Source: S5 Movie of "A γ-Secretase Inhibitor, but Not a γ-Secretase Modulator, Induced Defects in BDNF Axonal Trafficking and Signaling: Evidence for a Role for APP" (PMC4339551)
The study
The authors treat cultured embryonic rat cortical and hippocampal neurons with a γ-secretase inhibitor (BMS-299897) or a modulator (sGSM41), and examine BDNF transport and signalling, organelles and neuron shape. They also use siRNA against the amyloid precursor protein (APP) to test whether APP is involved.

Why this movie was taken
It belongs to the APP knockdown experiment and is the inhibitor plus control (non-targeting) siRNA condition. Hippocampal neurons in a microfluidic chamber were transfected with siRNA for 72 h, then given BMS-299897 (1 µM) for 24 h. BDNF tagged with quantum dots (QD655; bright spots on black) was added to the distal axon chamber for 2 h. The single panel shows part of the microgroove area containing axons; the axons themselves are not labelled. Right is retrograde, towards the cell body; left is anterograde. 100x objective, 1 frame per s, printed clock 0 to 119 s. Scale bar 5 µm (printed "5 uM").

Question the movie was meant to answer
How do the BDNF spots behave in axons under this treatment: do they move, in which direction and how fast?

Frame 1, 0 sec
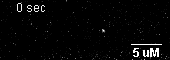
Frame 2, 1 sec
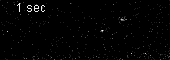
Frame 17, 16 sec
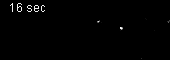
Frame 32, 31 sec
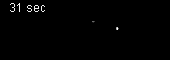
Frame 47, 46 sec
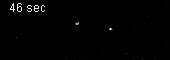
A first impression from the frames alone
The central carrier seems to slow or turn at the same axonal sites on separate visits. Seen: by eye, the carrier turns or lingers at nearly one place at 16 s, at 27 s and through 102-110 s. About 3 µm distal of that, it waits at 0-3 s, slows at 51-54 s and turns near 114-115 s. A third dwell, about 1.5 µm more distal, lasts from about 58 to 88 s. The notes explain pauses by motors on the endosome or a tether. Return to the same sites up to about 110 s later points instead to something fixed in the axon. Inference: microtubule ends, a docked mitochondrion, local ER or a narrowing could stop cargo there. Caution: the carrier covers only about 6 µm, so chance overlap of a few pauses is quite possible.

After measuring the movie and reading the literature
Repeated stops by one carrier: chance suffices
One packet of the growth factor BDNF, shuttling over about 6 µm of a nerve fibre, slowed or turned near some of the same places more than once, but no more often than shuffled versions of its own path, so a fixed obstacle in the fibre is neither shown nor ruled out.

A BDNF-carrying endosome in an axon is pulled by opposed motors, so it runs, stops and reverses. The first reader noticed that the central carrier seemed to stop or turn at the same places on separate visits, and proposed something fixed in the axon. What cannot be tested here comes first: nothing in the axon but BDNF is labelled, drift along the axon has no reference, and this is one carrier.

The places are largely as described. The carrier was located in 116 of 120 frames. Upper-place stops lie at x = 120.8, 121.3 and 120.4 px (16, 24-27, 102-110 s), agreeing to about 0.15 µm. The lower place is 3.0 µm distal: 101.5 at 0-4 s, 103.1 at 48-52 s, 102.2 at 115-118 s. The third, about 1.5 µm further, is a dwell at 57-74 s followed by a slow creep. Left out were a dwell at 115.6 (33-42 s) at none of these places, an overshoot of the upper place by 0.65 µm at 101 s, and a 1.5 µm step across the lower one at 91-92 s.

Do the stops coincide more than they must? The carrier covers 28 µm of path inside 6 µm. Separate pauses lay within 2 px in 5 of 56 pairs (0.089); three kinds of shuffled track gave 0.077-0.124 (p = 0.36-0.62). A scan for places with three visits found no excess. Comparing slowing position by position over 6 passes gave a score leaning towards fixed sites, but not significant (p = 0.17-0.19). The clustering test detected simulated fixed sites in only 38-68% of runs, with 5% false positives. Chance therefore suffices (about 70%, inference), and fixed sites (about 25%) are neither shown nor excluded.

Two other shuttling carriers, in S2 and S6, gave nothing in the same tests (0 of 2). In S4 and S1 a carrier passed a place where another had stood or was standing (2 events). In S1 two carriers were also slow in one shared stretch, but together. Different microtubules could explain the passing, so this is weak evidence.

The paper reports direction-switching under this drug, and Fig 7B appears to plot this carrier's first 60 s. No stop-position analysis was found in the parts read. Its mitochondrial clustering was not imaged with BDNF. Fixed pausing sites are known from worm axons at microtubule ends, on mitochondria and at nodes of Ranvier.

Deciding it needs many carriers crossing one stretch, with microtubule ends or mitochondria labelled.

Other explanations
1. Fixed sites (microtubule ends, mitochondrion, ER, narrowing): about 25%. For: places agree to 0.15-0.3 µm, up to about 110 s apart; slowing score positive; such sites are known elsewhere. Against: no significant clustering, a skipped crossing, a dwell elsewhere. Pass-throughs in S1 and S4 are weak evidence, since a cargo on another microtubule could pass and those are different axons. Nothing labelled, so no cause can be named.
2. Elastic tether or confining boundary: about 3%. Against: upper turns range from 120.8 to 124.6, lower from 87.7 to 111.2, with dwells in mid-range.
3. Stage drift or display artefact making the motion: about 2%. Against: the carrier moves micrometres both ways while a faint spot on a parallel line moves differently; sideways drift only about 1 px. Drift along the axon is untested and could blur or shift true sites by an unknown amount; fixed spots in S2 stayed within about 1 px along x.

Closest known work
Nearest: PMC7873188 (opened): in C. elegans axons synaptic vesicle precursors frequently pause at given positions, identified as microtubule ends, and others traverse them. Same: place-specific pausing with pass-throughs. Differs: many vesicles per site (at least 10 traversing, 5 pausing), other cargo and organism. What would be left as new is one BDNF endosome revisiting its own sites, and that is not shown here.
PMC6333918 (opened): Rab7a endosomes in retinal ganglion cell axons often pause on mitochondria, some contacts over 2 min. Differs: partner labelled; no repeat visits by one carrier in the passages read.
PMC11544082 (opened): signalling endosomes slow and pause more at nodes of Ranvier in vivo. Differs: myelinated axons, many carriers.
PMC9008462 (opened): BDNF-QDs in DRG axons show runs, pauses and, in the axonal compartment, back-and-forth motion. Same probe; no stop-site analysis in the passages read.
PMC10662051 (abstract only): vesicles with purified opposed motors give runs, pauses and reversals without regulators.

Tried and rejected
Pair clustering at 1, 1.5, 2 and 3 px against three nulls: no excess. Scan for places with three or more visits at three widths: no excess. Pass-to-pass slowing at two bin sizes: positive but not significant, p = 0.17 and 0.19. Same tests on S2 and S6 shuttling carriers: nothing. Power check: moderate only; the slowing test's own power was not measured. Cross-cargo check in S1 and S4: two pass-throughs, one ambiguous shared slow stretch. S3 carriers mostly on separate tracks, not usable. The first clustering script failed on a syntax error and was rerun.

